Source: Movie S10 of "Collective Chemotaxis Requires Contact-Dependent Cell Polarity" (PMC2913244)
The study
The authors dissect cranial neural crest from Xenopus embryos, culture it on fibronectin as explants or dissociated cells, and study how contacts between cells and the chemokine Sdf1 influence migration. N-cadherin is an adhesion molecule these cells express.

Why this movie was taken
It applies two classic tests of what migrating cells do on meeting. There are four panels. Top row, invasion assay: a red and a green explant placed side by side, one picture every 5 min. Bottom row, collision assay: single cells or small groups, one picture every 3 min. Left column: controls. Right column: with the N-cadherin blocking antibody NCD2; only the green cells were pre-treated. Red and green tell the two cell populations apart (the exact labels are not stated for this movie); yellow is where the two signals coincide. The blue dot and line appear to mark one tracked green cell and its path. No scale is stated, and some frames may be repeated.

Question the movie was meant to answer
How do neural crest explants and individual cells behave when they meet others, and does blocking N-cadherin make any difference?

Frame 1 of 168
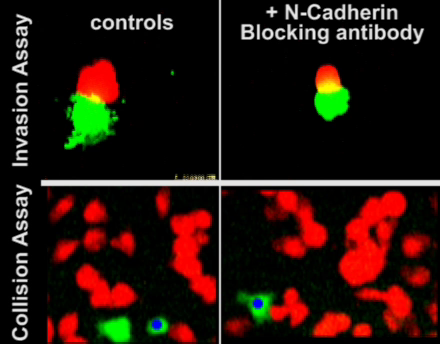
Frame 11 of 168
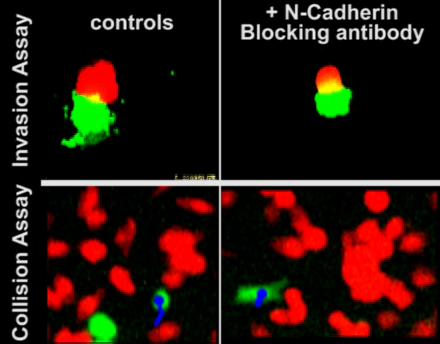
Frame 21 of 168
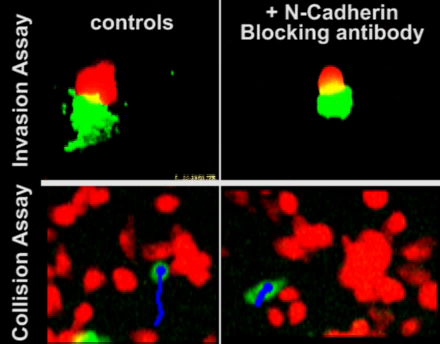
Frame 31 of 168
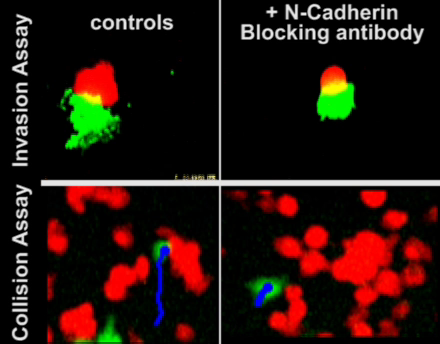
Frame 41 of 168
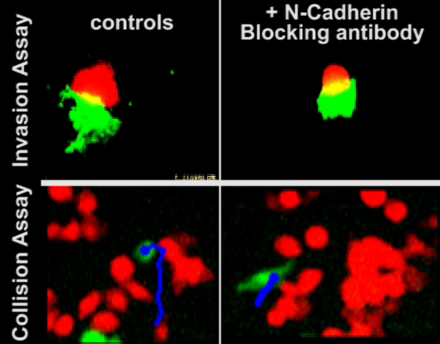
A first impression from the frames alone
The NCD2 pair may be coalescing, with the treated tissue engulfing the untreated one, rather than mixing cell by cell. Frames: two stacked lobes lose the notch between them and round into one compact body. Overlap comes to fill most of the untreated explant, leaving a thin untreated cap on one side and a thin treated rim on the other. Few single cells leave. Established knowledge: when two tissues of unequal cohesion touch, the less cohesive one tends to spread around the more cohesive one. Inference: NCD2 probably lowers cohesion in the treated explant only, so engulfment with rounding could give the same rise in overlap without loss of contact inhibition. The untreated tongue would then be a more cohesive core sinking into a looser shell. The notes mention stacking but not this mechanism.

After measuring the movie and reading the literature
Treated clump shifts onto its untreated neighbour
In the one pair of frog neural crest clumps filmed with N-cadherin blocked on one side, the treated clump shifted bodily onto the untreated one until about four fifths of the untreated area was overlaid, but the movie cannot show whether this is engulfment, crawling over, or mixing of cells.

The tests that would settle this finding, optical sections and one-sided against two-sided blockade, cannot be run on the movie. What follows describes one treated pair and one control pair.

A red untreated neural crest explant sits against a green one whose N-cadherin was blocked. The paper reads the growing yellow zone as the groups invading each other because contact inhibition is lost. The first reader asked whether the treated tissue instead engulfs the untreated one.

My first measurements clipped the red lobe and made the cover look almost complete. With the full lobe, the red area also carrying green rises from 0.48 to 0.81, or from 0.20 to 0.68 at a strict threshold; the control never exceeds 0.21 at the middle threshold. Bright green borders 0.61 of the red outline at the end, up from 0.36. Few cells leave, unlike the control. But a fifth of red stays uncovered and half of green stays green only, so there is no shell. The pair becomes less elongated, yet so does the control.

The most useful measurement is which tissue moved. In panel coordinates the red centroid varies by less than four pixels vertically, while the leading and trailing edges of bright green both move nine to ten pixels toward it. In the control, the red explant moves seventeen pixels toward green with little overlap. So the treated explant shifted bodily onto or under the other, and approach alone does not explain the overlap. Against a simple picture, red also widened and sent a tongue into green territory. Both channels are saturated, so mixing inside the overlap is invisible, and a green haze fills the red lobe from the first frame.

Bodily displacement is seen; its cause is untested. Movement without contact inhibition fits the paper's statement that blocking one or both explants gives wide overlap. Engulfment predicts a weaker effect when both are blocked, but the paper pools these cases. For engulfment, the same group later showed that normal and N-cadherin-depleted crest cells sort apart and that depleted cells adhere less. Against it, adhesion differences had little effect on Xenopus ectoderm-mesoderm separation, and N-cadherin-null stem cells intermixed with wild type.

The overlap is in Figure 7. That overlap might reflect failure to escape contact was already noted for cadherin-11. What remains is a modest alternative reading of one example. I give sheet-like movement after lost contact inhibition about 45%, engulfment 20%, mixing 20% and optical stacking 15%.

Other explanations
1. Engulfment by unequal cohesion, the finding's own reading (about 20%).
For: green borders more of the red outline with time, 0.36 to 0.61; no detached red pieces; the same laboratory later reported that control and N-cadherin-morphant crest cells sort apart and morphants adhere less.
Against: coverage stays incomplete; red widens and sends out a tongue rather than rounding; rounding also occurs in the control; overlap is reported with both explants blocked; one NCD2 explant in S8 spreads as a sheet with few leavers, so lowered cohesion is not obvious (partly out of frame).

2. Cell-by-cell mixing, the paper's 'invasion' (about 20%).
For: dim mottled red flank beside the tongue late on.
Against: no separate red pieces of 3 px or more in any distinct image, but saturation hides mixing inside the overlap and hidden red cells would still be attached.

3. Projection of a thick, poorly spread pair tilting or stacking, plus scattered light (about 15%).
For: haze from frame 1; the red-green axis turns from 100 to 77 degrees.
Against: the rise holds at threshold 235, and haze at 5-8 px falls from 98 to 64 while overlap rises.

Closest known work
Nearest, opened (passages): PMC3272547. Control and N-cadherin-morphant Xenopus neural crest cells segregate after 24 h in reaggregates, and morphants adhere less. Same cells and same kind of difference; differs in using dissociated cells, a morpholino and no confrontation. What is left as new is only the description of one confronted pair as bodily displacement with incomplete cover, and the question of what the overlap index measures.

Also opened (passages):
- PMC3877381: cadherin-11 knockdown raises the overlap index; the authors note this might reflect failure to escape the contact area. So 'overlap need not be invasion' is already in print.
- PMC4552721: pre-migratory and E-cadherin-expressing crest explants intermix more.
- PMC5536867: treats overlap as an indication of impaired contact inhibition.
- PMC3925315 and PMC7788919: E-cadherin-null stem cells envelop wild type, which can reverse; N-cadherin-null cells intermix.
- PMC5537356: in Xenopus ectoderm-mesoderm separation, adhesion differences had little effect.

PMC2635562 (identifier from memory, believed to be the original assay): not in the collection, unread.

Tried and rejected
- First-round numbers: withdrawn for red extent, overlap and coverage because the crop clipped the red lobe; near-complete cover (0.88-0.98) was an artefact of that.
- Rounding and centroid approach as evidence of coalescence: both also occur in the control.
- Overlap rise as a pure threshold effect: rejected, it rises at every threshold from 40 to 235.
- Overlap rise as growing haze alone: not supported, haze at 5-8 px falls.
- Stage drift: excluded only for frames 119-165; uniform drift could not bring green closer to red, but 'red stays put' before then is in panel coordinates only.
- Red-piece count as a test of mixing: 0 in NCD2 and 0 in control, so it does not discriminate; the same kind of count finds 6-12 green pieces in the control.
- S8 and S9 as cohesion tests: conflicting, by eye and in a different assay.

